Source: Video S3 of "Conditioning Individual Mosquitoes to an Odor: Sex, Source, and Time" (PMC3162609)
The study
The authors work with the southern house mosquito, Culex quinquefasciatus, from a laboratory colony and from the field. They pair an odor with a sugar meal for single mosquitoes and later test their close-range response to the odor, comparing sex, age, source and time since conditioning.

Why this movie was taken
It belongs to the descriptive part done before any odor conditioning, which records how mosquitoes behave at close range in relation to food. The mosquitoes had been denied 10% sucrose for 24 h, and no sugar solution had yet been introduced. Dead mosquitoes lay on the floor of the colony cage. A few mosquitoes were moved in a petri dish to a dissecting microscope and filmed through the eyepiece with a digital camera, hence the round field with dark corners. Single view, ordinary light, no dye, fluorescent marker or added odor. Sex, exact age, source population, frame timing and scale are not given for this clip.

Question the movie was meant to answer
How do sugar-deprived mosquitoes behave around dead mosquitoes when no sugar is offered, and which parts of the bodies, if any, do they contact?

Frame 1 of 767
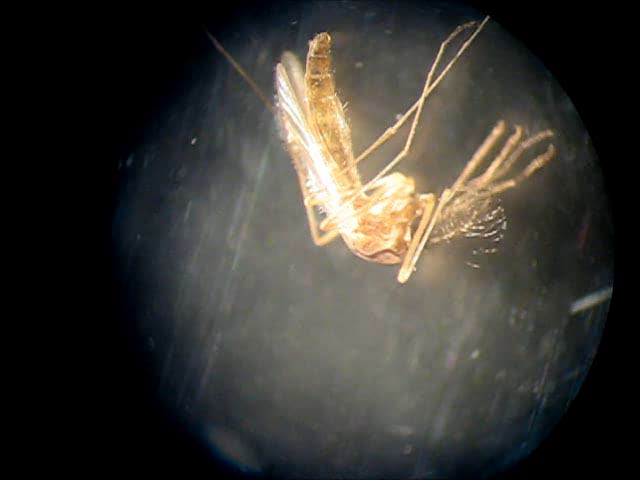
The system is an encounter between hungry adult *Culex quinquefasciatus* and a dead member of their species. Adults of both sexes burn plant sugars for flight and maintenance, storing meals in the crop, so 24 h without sucrose should deplete reserves and raise the drive to search. In mosquitoes generally, antennae and maxillary palps detect odors, while taste hairs on the tarsi and on the labella at the proboscis tip judge a surface on contact; sugar or water there can trigger probing and drinking. A carcass might offer traces of sugar, hemolymph or moisture, and the clip asks whether live mosquitoes contact it, and where.

For now, only one mosquito is clearly in view, and no contact is taking place. It is probably a carcass: it lies on its side with wings folded along the abdomen and legs bent and raised rather than bearing weight, though one frame cannot prove it is dead. The fan of long hairs at the head suggests a male's plumose antennae, so this is tentatively a male. The abdomen is slender, with no obvious swelling from a recent meal, and the thorax and abdomen look intact. The bare floor beside the thorax is unoccupied.

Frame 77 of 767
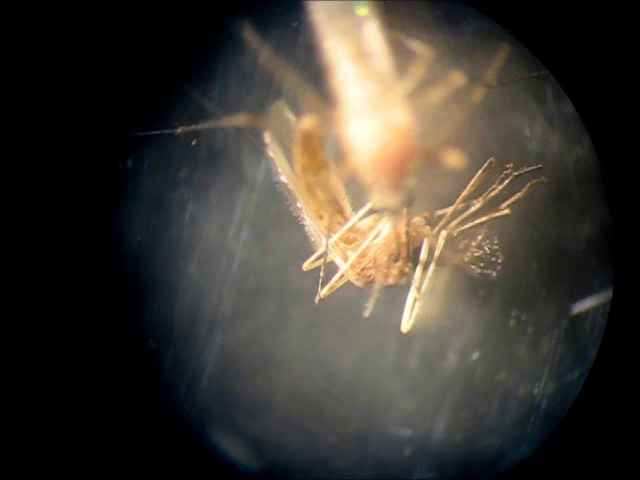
A live mosquito has found the body and is now exploring it with legs and mouthparts. Its legs arrive first, from the abdomen-tip end. Its head then comes over the abdomen and slows there, but its thin, dark proboscis already reaches ahead onto the side of the thorax, and one foreleg tarsus is set down across the front of the thorax. The head then follows and ends just above the thorax. Directing the mouthparts past the abdomen hints at searching for a site, although a single approach cannot show preference.

Tarsal taste hairs were probably sampling the cuticle first, and hunger or thirst would lower the threshold for extending the proboscis to probe. The live insect stands above the focal plane, but its proboscis can be followed down toward the cuticle, so its labella probably touch the thorax. Piercing or drinking cannot be seen.

The lying mosquito stays still until the visitor arrives, then its body shifts and its legs are rearranged as the visitor climbs over. Passive pushing explains this best and strengthens the reading that it is dead.

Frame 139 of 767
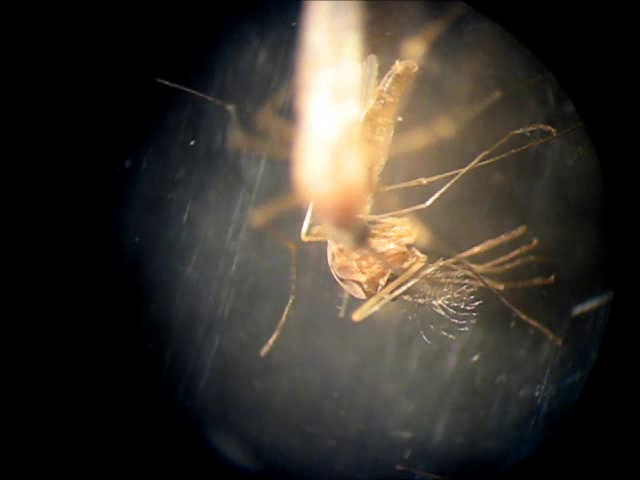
The live mosquito stays at the carcass's thorax and keeps working there, so this is sustained investigation rather than a crossing. Its head remains over the thorax throughout, shifting only slightly, while its tarsi spread to either side of the body. At first the carcass barely moves. It then turns fairly abruptly, its abdomen swinging beneath the visitor and emerging on the other side while the thorax stays under the visitor's head. The bent legs largely travel with the body, with no sign of walking or righting, as expected of a corpse being pushed or levered.

Mouthpart pressure at the thorax, leg leverage, or both could supply that force. Staying without an offered sugar reward suggests that contact cues, perhaps moisture or residues on the cuticle, are sustaining the search, but this is a guess. The proboscis is hidden or blurred by the end, so piercing and fluid uptake remain unproven.

As the carcass turns, a leg that is probably another live mosquito's is planted on the floor beyond the carcass's head. It is soon withdrawn without visible contact, so other mosquitoes are walking nearby. The dead insect's hair fan, now more openly displayed, strengthens its reading as a male.

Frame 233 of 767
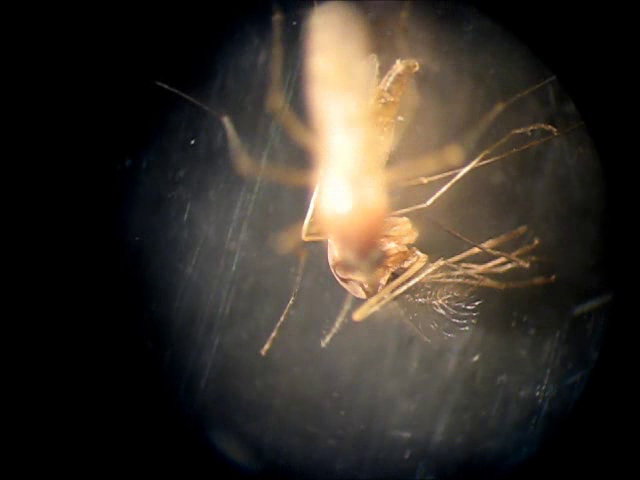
The live mosquito is re-examining the thorax: it backs its head toward the base of the abdomen, pauses there, then comes forward until its head lies over the thorax again, slightly farther along than before. Its dark proboscis moves with it, from the front margin of the thorax back to the bases of the dead legs and then onto the front thorax again. This return strengthens the case for a local, repeated search, although the thorax may simply be convenient from this stance.

The visitor makes the shift mostly by moving its body over its legs. One foreleg tarsus stays planted, while the other is repositioned closer to the carcass, near its bunched legs. Brief withdrawal and return would let taste hairs on the tarsi and labella test neighboring cuticle, probably with hunger or thirst keeping the search going despite no offered sugar. The proboscis can often be followed down toward the cuticle, which favors probing over a mere change of footing, but drinking cannot be seen.

The carcass's thorax, bent legs and hair fan stay essentially in place, so this adjustment exerts too little force to turn it, and the carcass makes no visible response of its own.

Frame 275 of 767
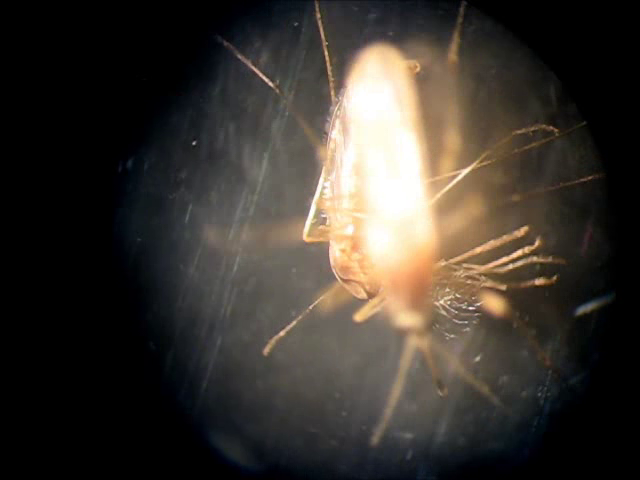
The live mosquito widens its search from the thorax to the whole front of the carcass, then moves past it. It first withdraws its head to the abdomen, swings toward the carcass's leg side, then crosses to the back of the thorax with its proboscis directed forward over it. It reaches the thorax's upper margin, draws back quickly, then advances until its head lies beyond the carcass's head region. Its dark-tipped proboscis now points past the body toward bare floor. Brief visits without a long stop fit sampling that finds little reward, so persistent hunger or thirst probably keeps it moving.

One foreleg stays planted while the other steps across beyond the hair fan. A slender pair diverging from the head travels with it. These are its antennae, and they carry only short, sparse whorls of hair rather than plumes. With a blunt abdomen as well, the visitor is probably female. The carcass stays put, and feeding remains undemonstrated.

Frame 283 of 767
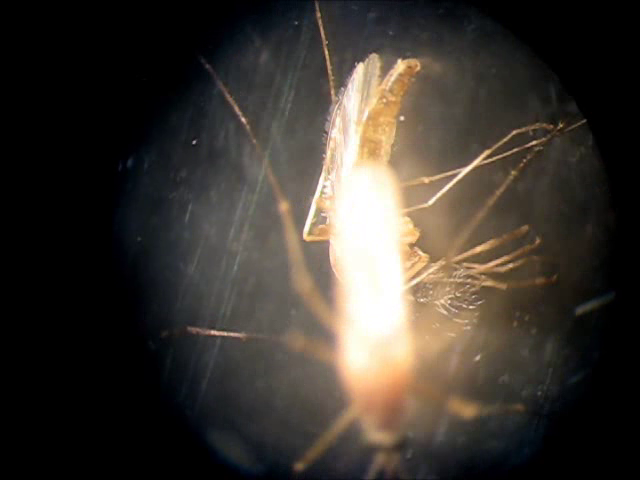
The live mosquito ends this bout of inspection and walks forward off the carcass's head end. Its head and proboscis are now over bare floor, well beyond the thorax they worked over earlier, while its own abdomen passes over the carcass and uncovers the dead insect's abdomen and wing tips. It advances modestly at first, then faster as its legs step in turn: a middle leg is planted out to the side, then a foreleg lifts and swings ahead, and a hind leg is drawn up from behind. These coordinated steps make active walking more likely than slipping.

Leaving without a further stop fits a search whose contact cues were too weak to hold it. That is an inference, since a brief drink earlier cannot be excluded and glare hides any abdominal swelling. The carcass's wings, bent legs and hair fan barely move, so the visitor's departure neither drags it nor provokes a response.

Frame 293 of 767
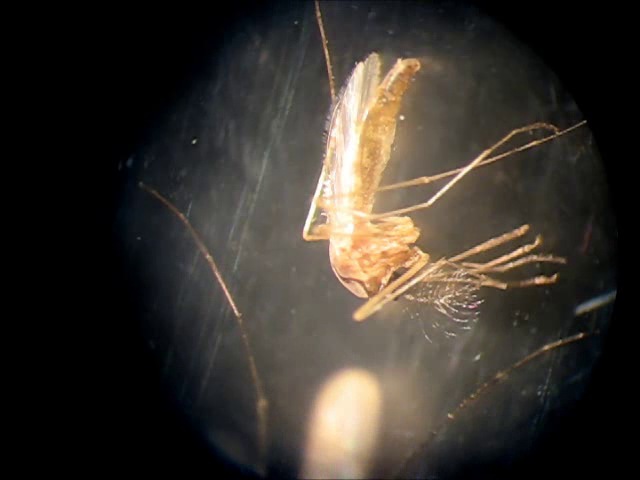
The live mosquito completes its departure, and visible contact with the carcass ends. Its abdomen tip clears the thorax and folded legs in a quick surge, then moves on more slowly until bare floor separates the two insects. The hind legs step in turn: one is planted farther forward, then the other swings past the carcass's hair fan and comes down beyond it. The body keeps advancing over these footholds, which confirms walking rather than slipping or flight. Probably, without a strong taste cue to hold it, the mosquito has resumed wider searching, though satiety or disturbance could also make it leave.

The re-exposed carcass keeps its posture, and its thorax shows no obvious tear or fluid. A fine puncture or small drink could leave no trace at this resolution, so feeding there remains unproven. The visitor's blunt abdomen tip, with no visible claspers, fits the tentative reading of a female.

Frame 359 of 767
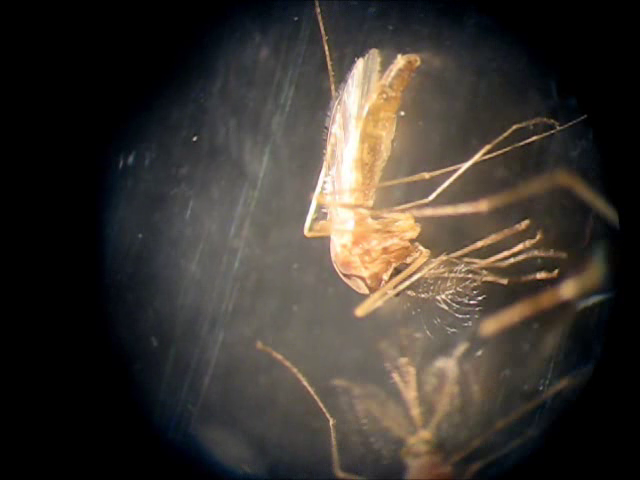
Another live mosquito now comes toward the carcass, after a short spell when nothing touched it. The first visitor's abdomen slips out of view, the dead insect lies alone with wings, legs and hair fan unmoved, and then a new head pushes in from the side where the visitor left and advances quickly toward the carcass's head. Bushy antennae flank its forward-pointing mouthparts and probably long, hairy palps, marking it as a male. If the first visitor's plain antennae were read correctly, this is a different individual.

Male mosquitoes do not take blood and rely on sugar, so hunger probably drives him too, although a chance encounter is possible. His foreleg is planted on the floor ahead of his body, but his mouthparts have not reached the carcass.

A further live mosquito is arriving from the carcass's leg side. One of its forelegs reaches across the thorax, and a stout, straight structure beside the hair fan, with a pale head behind it, is probably its proboscis. It is out of focus, so contact is uncertain.

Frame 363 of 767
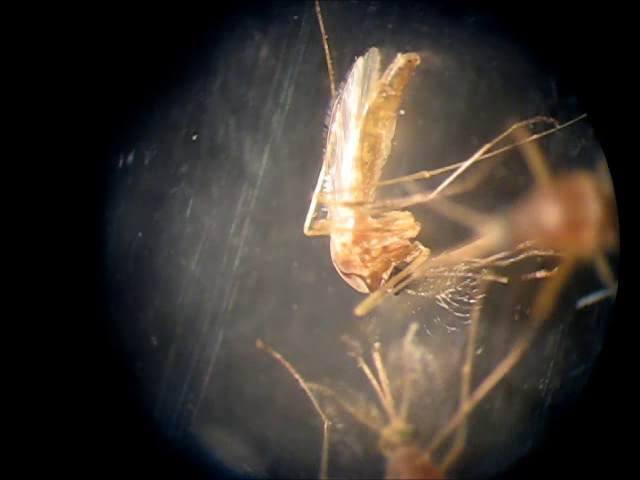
The live mosquito on the carcass's leg side has now reached the body, so at one moment two live mosquitoes are near the same dead one. This newcomer walks in quickly. Its head and then its thorax come into view, and its proboscis swings from beside the hair fan to a line across it, aimed at the dead insect's head and front of the thorax. Its foreleg stays set across the carcass's thorax as the body advances.

The plain antenna and lack of bushy plumes suggest a female, possibly the first visitor returning. Tarsal taste hairs may be testing the cuticle, but the newcomer stands above the focal plane, so contact by the proboscis tip is unproven.

The male barely advances and keeps one foreleg planted. He may be pausing or hindered by the newcomer's legs, which extend close beside him. The carcass itself stays still.

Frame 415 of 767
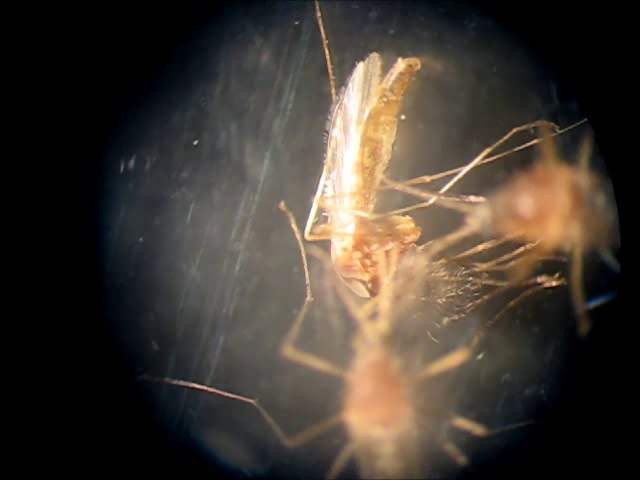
The male now moves from hovering at the edge of the encounter to climbing over the carcass. At first his head sways from side to side with one foreleg planted, then he steps closer, and in a final quick advance the foreleg comes down beside the dead insect's thorax. His mouthparts end over its head and front thorax, the area where the first visitor also spent time. The swaying could let his antennae and palps sample odor while his tarsi test surfaces, with sugar hunger probably driving him, but interest in the other live mosquito is possible. He is above the focal plane, so contact by the proboscis tip is unproven.

The plain-antennaed newcomer largely holds its place on the leg side, with its proboscis still aimed at the front thorax. It shifts one foreleg from the thorax toward the base of the abdomen and swings the other past the hair fan, setting its thin end down beside the carcass's head. This footing straddles the dead insect's front end and lies across the male's path. Neither live insect visibly displaces the other, and the carcass is not dragged.

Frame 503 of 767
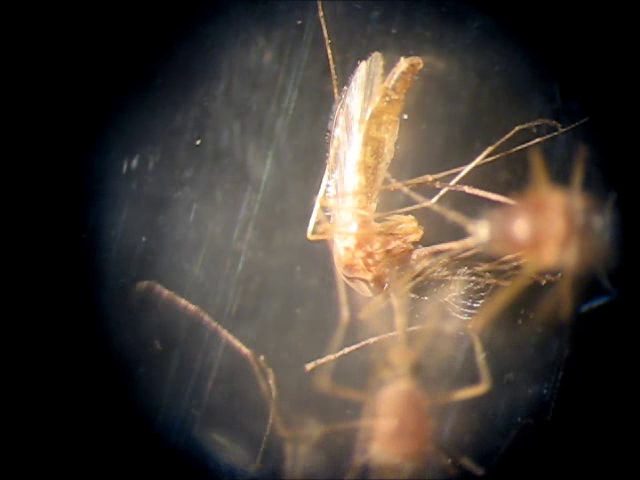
The male makes two closer inspections of the carcass, then backs off quickly without leaving. He gathers his forelegs inward, bringing one tarsus to the thorax edge, and his body follows until his head reaches the carcass's hair fan. He eases back, returns, then retreats abruptly to farther out than he began, with his mouthparts still directed at the carcass's head and a leg on his outer side lifted and swung forward. Such advances and withdrawals resemble the first visitor's behavior and fit contact sampling, with sugar hunger a probable drive.

Crowding could also explain the retreat. As he pulls back, the thin end of the plain-antennaed visitor's foreleg lies farther out beside his head than before, and the plumes and then a leg of another mosquito, probably a male, appear close to his outer side. His proboscis tip cannot be followed.

The plain-antennaed visitor stays on the leg side and settles its proboscis. The lobed tip comes into focus against the underside of the front thorax, near the front leg bases, and rests there. Tip and cuticle are sharp together, which makes labellar contact likely. Uptake of fluid cannot be seen. The carcass remains passive.

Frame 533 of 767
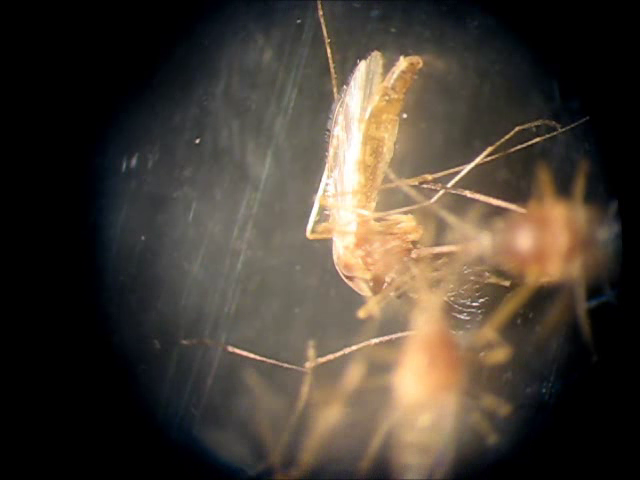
The male returns for another inspection of the carcass's head and front thorax, this time pressing closer. He advances at first, eases back slightly while holding his stance, then surges forward until his head reaches the hair fan, with his mouthparts directed at the front of the dead insect. The surge coincides with a quick repositioning of his own outer leg, so he is stepping in. Coming back so soon after retreating weakens the idea that he had rejected the site. Weak odor or contact cues, with sugar hunger probably behind them, may keep drawing him, but interest in the live neighbor is also possible.

Another mosquito is pushing in beside his outer flank. Its foreleg stands on the floor there for much of this time, and its legs and plumes press forward as he surges, so a nudge from behind could have helped to move him.

The plain-antennaed visitor keeps its proboscis tip on the underside of the front thorax and scarcely shifts it, more like sustained probing than the male's in-and-out visits. Its foreleg stays planted beside the carcass's head while the male moves over it. The carcass stays passive. The male's proboscis tip is too blurred to follow, and drinking by either insect is unproven.

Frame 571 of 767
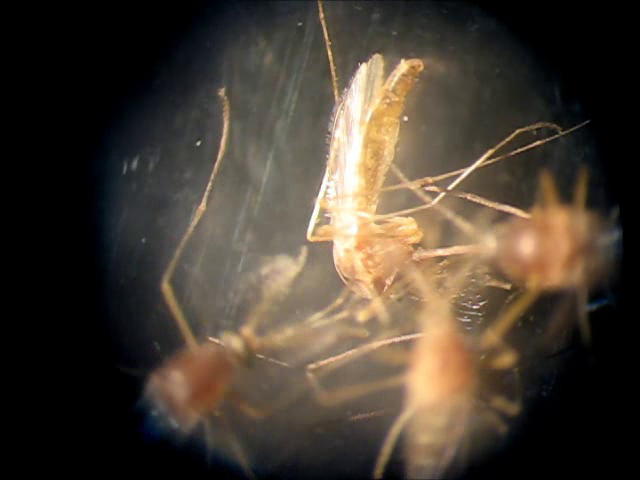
The mosquito that had been pushing in beside the earlier male now comes fully into view, so three live insects attend the carcass. It is clearly male, with plumose antennae and long, hairy palps beside a forward-directed proboscis. He enters quickly on the earlier male's open side, stepping across that male's outstretched leg, then moves outward and holds there briefly with his head pointing past the carcass. He then turns sharply and aims his mouthparts at the dead insect's head and front thorax, one foreleg spread out to the wing side. Such a pause and turn would fit orientation to odor or moisture by a sugar-hungry male, but the other mosquitoes could equally have drawn him.

Three heads now face the same region, which strengthens the case for a favored site. The plain-antennaed visitor gives the strongest evidence of contact: its sharply focused proboscis tip stays against the underside of the front thorax and hardly shifts while the males move around it. That fits labella held on the cuticle, perhaps probing, although fluid uptake is not visible. The earlier male also holds position, and the carcass stays passive.

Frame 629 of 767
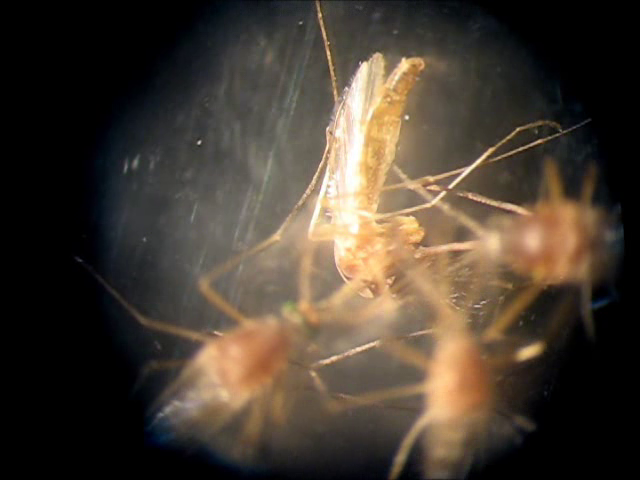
The latest male closes on the carcass and then settles into sustained close inspection. He walks in quickly, swinging one foreleg from open floor to the carcass's wing edge, where its tarsus probably touches down. He reaches his closest point early, eases back slightly, and then holds with his mouthparts directed at the dead insect's head and one plumose antenna angled toward its thorax. This fast approach followed by a stop suggests that odor or contact cues are arresting his walking, with sugar hunger a plausible drive, though attraction to the other live mosquitoes remains possible.

The earlier male keeps his stance but draws back slightly late on, perhaps crowded by his neighbor or ending a sampling bout. The plain-antennaed visitor barely moves and keeps its proboscis tip at the underside of the front thorax, with only small shifts late on, so crowding does not break its contact. The carcass stays passive and in place. Three sets of mouthparts still converge on its front end. The males' tips are blurred or overlapping, and piercing and drinking remain unproven for all three.

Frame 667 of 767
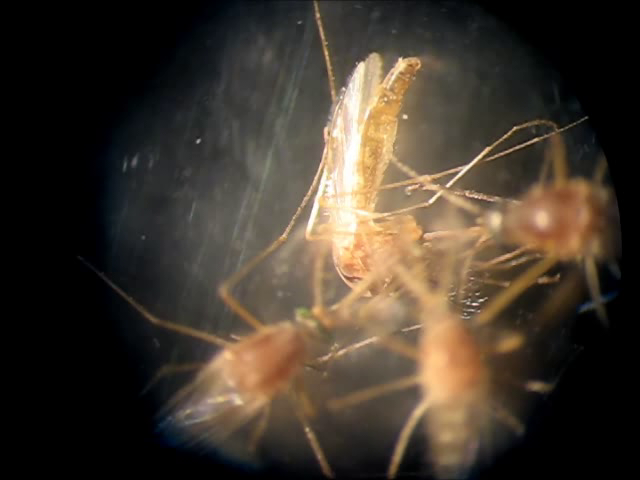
The three live mosquitoes keep inspecting the carcass together, and the earlier male makes another quick advance and partial retreat. He surges until his head lies over the hair fan, holds only briefly, then eases back while still facing it. Legs on his outer side reposition around this lunge, so active stepping is more likely than jostling. Such in-and-out approaches fit repeated sampling with antennae, palps and taste hairs, probably driven by sugar hunger and a cue too weak to arrest him.

The plain-antennaed visitor ends its long hold on the thorax. Around the male's lunge its proboscis becomes unsteady, and the tip later comes free of the thorax edge as the head and body shift slightly toward the carcass's abdomen. Jostling by the male is a likely cause, though it may simply have finished probing. It does not leave. The latest male creeps inward and keeps his mouthparts toward the carcass's head, which supports sustained interest.

During the lunge, fine appendages appear beside the hair fan. They may be carcass parts nudged by the male, although changing overlap could also reveal them. The carcass's trunk stays essentially in place, and no uptake of fluid can be seen.

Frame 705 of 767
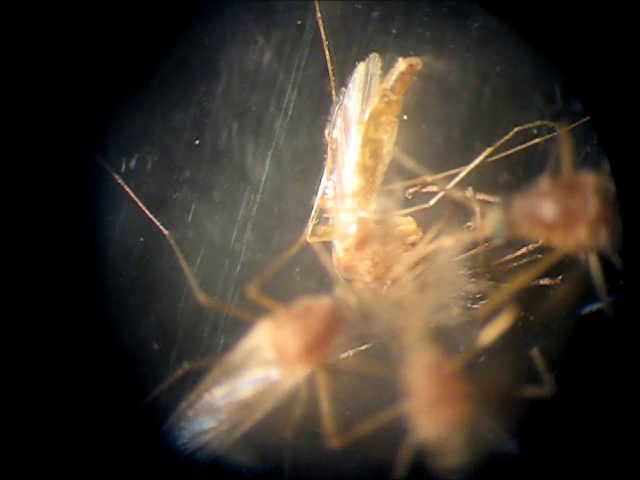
The two males now change places in how closely they press the carcass, the first sign that they may affect one another. The earlier male first creeps forward and holds his head over the hair fan, so a cue there seems to arrest him longer than I suggested last time. The latest male rocks back and forth by small amounts, then lifts and swings an outer leg forward, probably the middle one, because his foreleg stays at the carcass's wing edge.

Near the end he steps in quickly and his head merges with the blur at the carcass's front. The earlier male then abruptly backs away, still facing it. Contact between their legs or antennae may have prompted the retreat, although the end of a sampling bout could coincide by chance.

The plain-antennaed visitor largely holds its place, and the carcass's trunk stays still. Glistening specks on the floor beside its head were there before any visitor came, so they are probably marks in the dish rather than fluid released by the probing. Overlapping plumes hide the males' mouthparts, so drinking remains unproven.

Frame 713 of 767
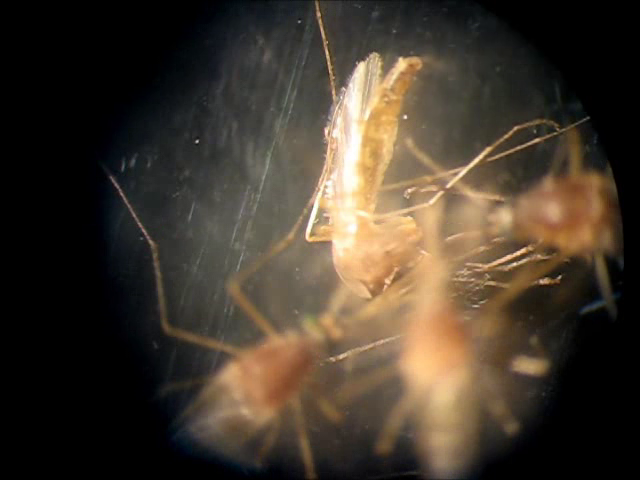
The two males trade places again, this time in reverse, which strengthens the idea that each affects how close the other comes. The earlier male moves first: he steps in quickly, his rear legs changing stance, until his blurred head and mouthparts extend past the front of the carcass's thorax. The latest male holds at first, then backs off promptly while still facing the body, with one foreleg still reaching toward its wings. Touch or air movement from the rival could have triggered this withdrawal, yet neither leaves, so sugar or water hunger probably still draws both to the same site.

The retreat bares the latest male's eye and large antennal bases, with mouthparts still pointing at the carcass. The plain-antennaed visitor scarcely moves, and the thin end of its foreleg stays planted beneath both males while they shift over it. The carcass's thorax is uncovered and shows no obvious fluid, though a dark area at its front could be shadow or damage. Feeding remains unproven.

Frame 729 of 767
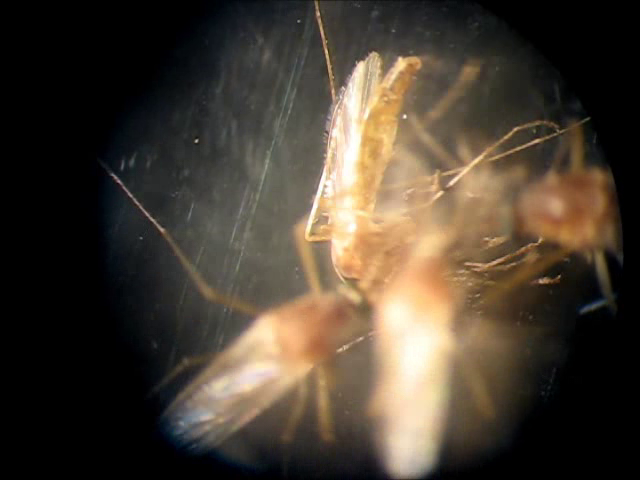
The two males now press in together, which weakens my idea that one's advance drives the other back. At first the earlier male rocks slightly in and out while the latest male holds his place, though the latter's inner foreleg draws closer to the carcass. The latest male then creeps forward and surges at the end, his body closing over that foreleg until his head reaches the front of the dead insect's thorax. The earlier male surges in beside him without giving way. Renewed approach despite crowding suggests that a cue there, perhaps moisture or residue, outweighs mutual disturbance in hungry insects, although each may also be drawn by the other.

Both heads now cover the dark front margin of the thorax, where soft neck membrane or damage might expose fluid, but the proboscis tips are hidden and drinking remains unproven. The plain-antennaed visitor stays, with blurred appendages now crowding the space before it, and its foreleg probably remains planted beneath the moving males. The carcass is not dragged.

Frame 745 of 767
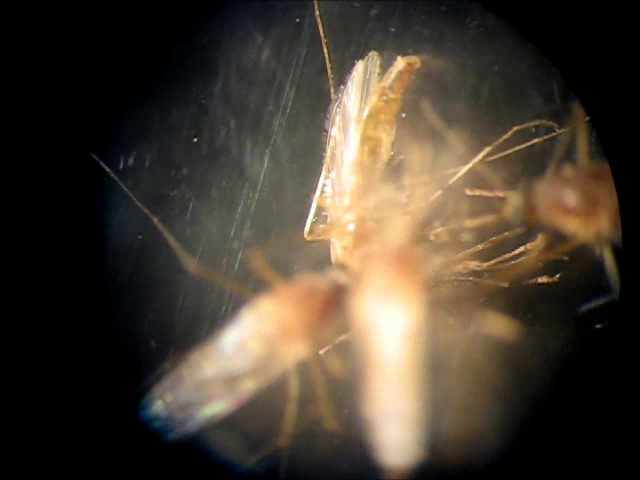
The two males keep working at the carcass's head and front thorax, but crowding now seems to change how they stand. The earlier male first presses forward, lifting and swinging out a leg on his outer side, then eases back and moves sideways across the front thorax until he nearly touches his neighbor. As he closes in, the latest male slides slightly backward. He also swings his nearer foreleg outward and folds it, still facing the body. This revives the idea of mutual disturbance, probably through touch, although he yields little ground, so hunger or thirst may still hold him there.

The plain-antennaed visitor stays, with slender structures now clearer ahead of its head. These could be its own appendages or the carcass's bent legs, so they do not show feeding. A thin leg end beneath the males, probably its foreleg, shifts slightly toward the carcass midway, as if reset or nudged in the crowd. The carcass's trunk stays still, and drinking remains unproven.

